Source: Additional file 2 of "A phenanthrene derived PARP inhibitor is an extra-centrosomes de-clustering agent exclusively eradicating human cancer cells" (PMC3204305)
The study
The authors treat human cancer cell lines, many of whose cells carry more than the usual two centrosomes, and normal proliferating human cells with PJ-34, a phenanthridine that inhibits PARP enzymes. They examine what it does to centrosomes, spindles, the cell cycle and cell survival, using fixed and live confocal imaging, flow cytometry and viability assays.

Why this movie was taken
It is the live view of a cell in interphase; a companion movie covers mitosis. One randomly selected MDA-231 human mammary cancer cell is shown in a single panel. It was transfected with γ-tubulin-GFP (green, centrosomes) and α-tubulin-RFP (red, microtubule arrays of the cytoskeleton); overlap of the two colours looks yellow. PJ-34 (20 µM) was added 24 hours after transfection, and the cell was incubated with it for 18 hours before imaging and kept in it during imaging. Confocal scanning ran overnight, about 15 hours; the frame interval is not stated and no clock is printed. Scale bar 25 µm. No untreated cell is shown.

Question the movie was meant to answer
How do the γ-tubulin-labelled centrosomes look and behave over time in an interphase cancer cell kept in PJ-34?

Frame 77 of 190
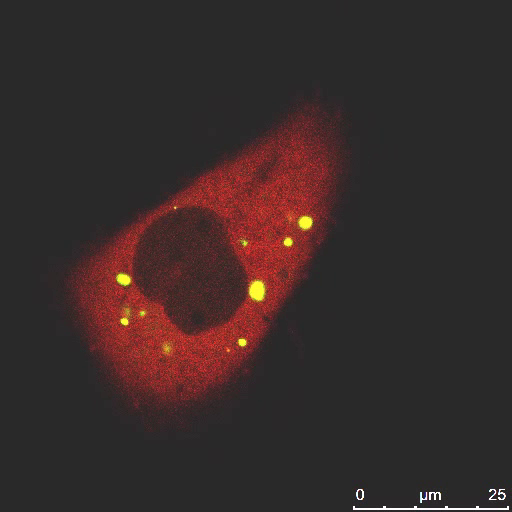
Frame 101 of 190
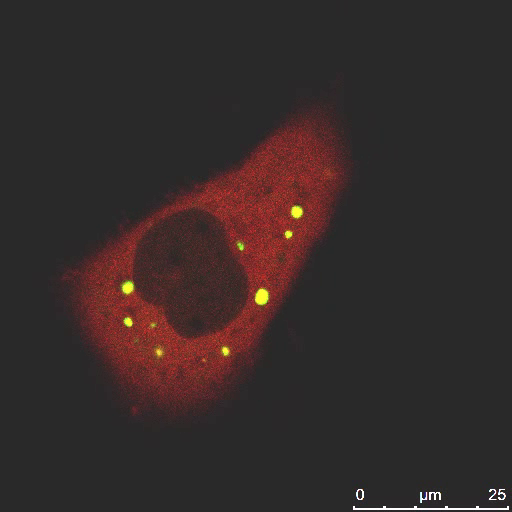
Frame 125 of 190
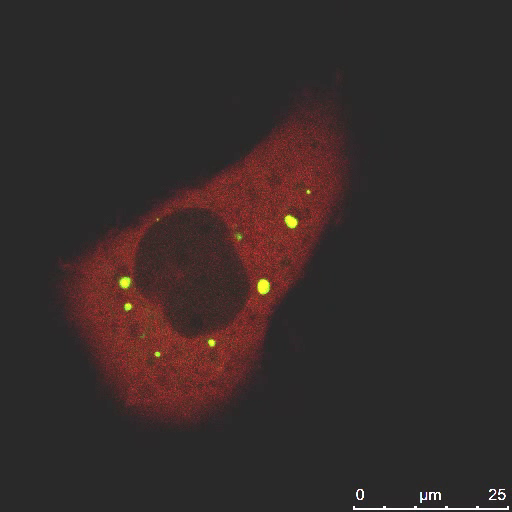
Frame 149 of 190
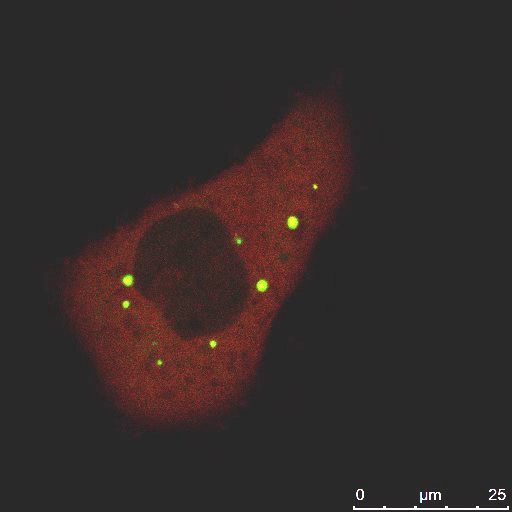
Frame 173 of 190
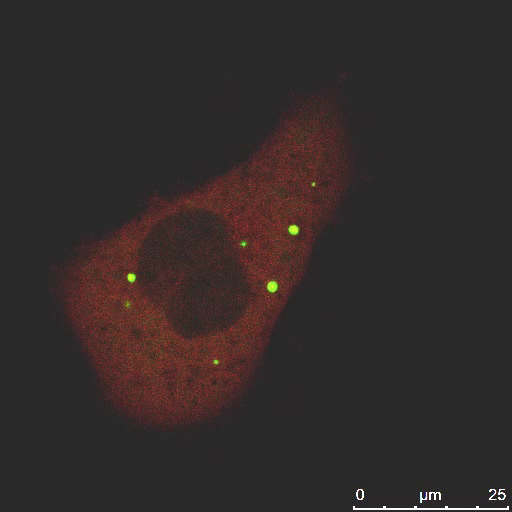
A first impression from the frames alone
Two γ-tubulin bodies merge and relax to a sphere over hours, like a very viscous condensate. Seen: the gap closes (about 3.8 µm at frame 101, 2.8 at 103, 1.6 at 108). A lobed body exists by frame 113, is still elongated at 119 to 135, and is near-round from about frame 140. The focal plane looks fairly steady over this stretch. Established: centrosomes that cluster keep discrete centriole cores, whereas liquid or gel droplets round up after contact. Inference: if frames are evenly spaced, rounding a roughly 2 µm body takes about 2 to 4 hours, far slower than typical liquid condensates. That suggests an ageing gel-like or sticky γ-tubulin phase, or slow compaction of an aggregate. The body joined at the indentation and the pair across the nucleus end equally round, so the same relaxation may be general. The background describes these bodies only as centrosomes and does not predict this behaviour.

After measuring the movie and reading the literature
Gamma-tubulin blobs sometimes merge and slowly round
In one drug-treated cancer cell, bright blobs of tagged gamma-tubulin that the authors call centrosomes touched about six times; two contacts ended in lasting mergers that slowly became round, while the other four came apart again.

What cannot be settled comes first. The file has no centriole label, no FRAP, no untreated cell and a saturated green display. Composition, material state and any role of PJ-34 are untested, and everything below concerns one cell.

The reported event is real. Two bodies about 2.0 and 1.2 µm across approach between frames 101 and 106 and are joined by a neck at 107-109. The neck fills within about three frames, then elongation fades slowly: median aspect ratio 1.80 at contact, 1.3-1.4 to frame 128, 1.20 to 137, then 1.1-1.2, against a floor of 1.08 before contact. Near-round from frame 140 is fair, though slight elongation lasts to about 156.

The body tumbles, but a simulated rigid tumbling pair would keep showing its long side, and the red signal shows the same neck and its loss. A second pair merges at frame 56 and rounds from 2.2 to about 1.2. A lobed cluster on the right also rounds, across focus changes.

The counting test narrowed the claim. Of about six contacts in the plane, two became lasting mergers; four (frames 1-2, 34, 47 and 71-73) came apart. Some may be overlap in depth, but the bodies do not behave as freely fusing droplets. Time constants also differ: 10 frames for one merger, 17 or 35 for the other depending on the starting frame. If 15 hours are spread evenly over 190 frames, that is about one to three hours.

My preferred account, inferred and about 55% likely, is soft, cohesive γ-tubulin-GFP assemblies, probably enlarged by transient transfection, that stick, sometimes merge, and slowly compact. Clustering and separating centrosomes is the main rival, and the contacts that come apart favour it; centrioles could sit unseen inside. Late shrinkage or bleaching may also help bodies look round.

The paper calls this interaction between centrosomes and uses it to argue that centrosomes are unimpaired. It does not report merging into spheres. Figure 2 shows centrin only in fixed cells.

The nearest paper opened describes CDK5RAP2 foci clustering in interphase cancer cells, some without centrioles and with little exchange. Pericentrin fragments fuse in seconds, then gel, and a GFP-tagged EB1 fragment makes cohesive coalescing aggresomes. What is left as new is small: two measured slow-rounding mergers of γ-tubulin-GFP bodies. The practical lesson is caution in counting transfected γ-tubulin spots as centrosomes.

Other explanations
1. Real extra centrosomes clustering and separating, with blended PCM and unresolved centrioles: about 25%. For: contacts that come apart (4 of about 6) look like clustering and declustering; interphase centrosome clustering is reported in cancer cells including MDA-MB-231; the authors' own label. Against: size up to about 3 µm, progressive loss of elongation, no aster resolved.
2. Membrane-bound bodies (lysosomes, autophagosomes with fluorescent protein, transfection particles): about 12%. For: bodies are also bright in red, about 2-2.5 times cytoplasm after background subtraction from frame 65 on, so bleed-through, trapped protein or autofluorescence are possible; kiss-and-separate contacts. Against: no rim or lumen seen, though saturation would hide one; slow rounding is unusual for vesicles (established knowledge).
3. Optical effect only (depth overlap, tumbling, saturation, shrinkage): about 8%. For: AR depends on orientation; brief contacts may be overlap. Against: the smaller body does not reappear after 107, the red signal agrees, and tumbling alone keeps high AR maxima.

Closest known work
Nearest: PMC13159102 (opened; dated 2026). Same: PCM foci of varying size cluster into fewer spots in interphase in cancer cells, later disperse, some foci lack centrioles, slow FRAP (about 70% immobile). Differs: CDK5RAP2 label; no shape relaxation after contact in the passages read.
PMC8349556 (opened): overexpressed GFP-pericentrin (854-1960) droplets fuse and split within seconds, age to a gel, recruit γ-tubulin. Differs: pericentrin fragment, much faster, FRAP done.
PMC9307276 (opened): acentriolar interphase PCM clusters, γ-tubulin needed, slow exchange. Differs: centriole loss in RPE1.
PMC1090566 (opened): a GFP-tagged EB1 fragment forms cohesive aggresomes whose cytoplasmic aggregates coalesce. Differs: protein; no slow rounding in passages read.
PMC7352794 (opened): PJ34 review; no such bodies in passages read.
PMC4260758 (title and opening only): declustering drugs in interphase.
Left as new: two measured mergers with slow rounding for γ-tubulin-GFP bodies in one cell.

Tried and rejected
First crop missed the body, redone in a check. Spliced frames: none found. Aster test inconclusive because tubulin-RFP is diffuse. One shared relaxation time rejected: 10, 17 or 35 frames depending on event and start. 'Every contact fuses' rejected by the contact count. Volume conservation only indicative. Companion-movie tracking failed on size and focus. Figure-by-figure viewing beyond Figure 2 was not done because the legends show other experiments.

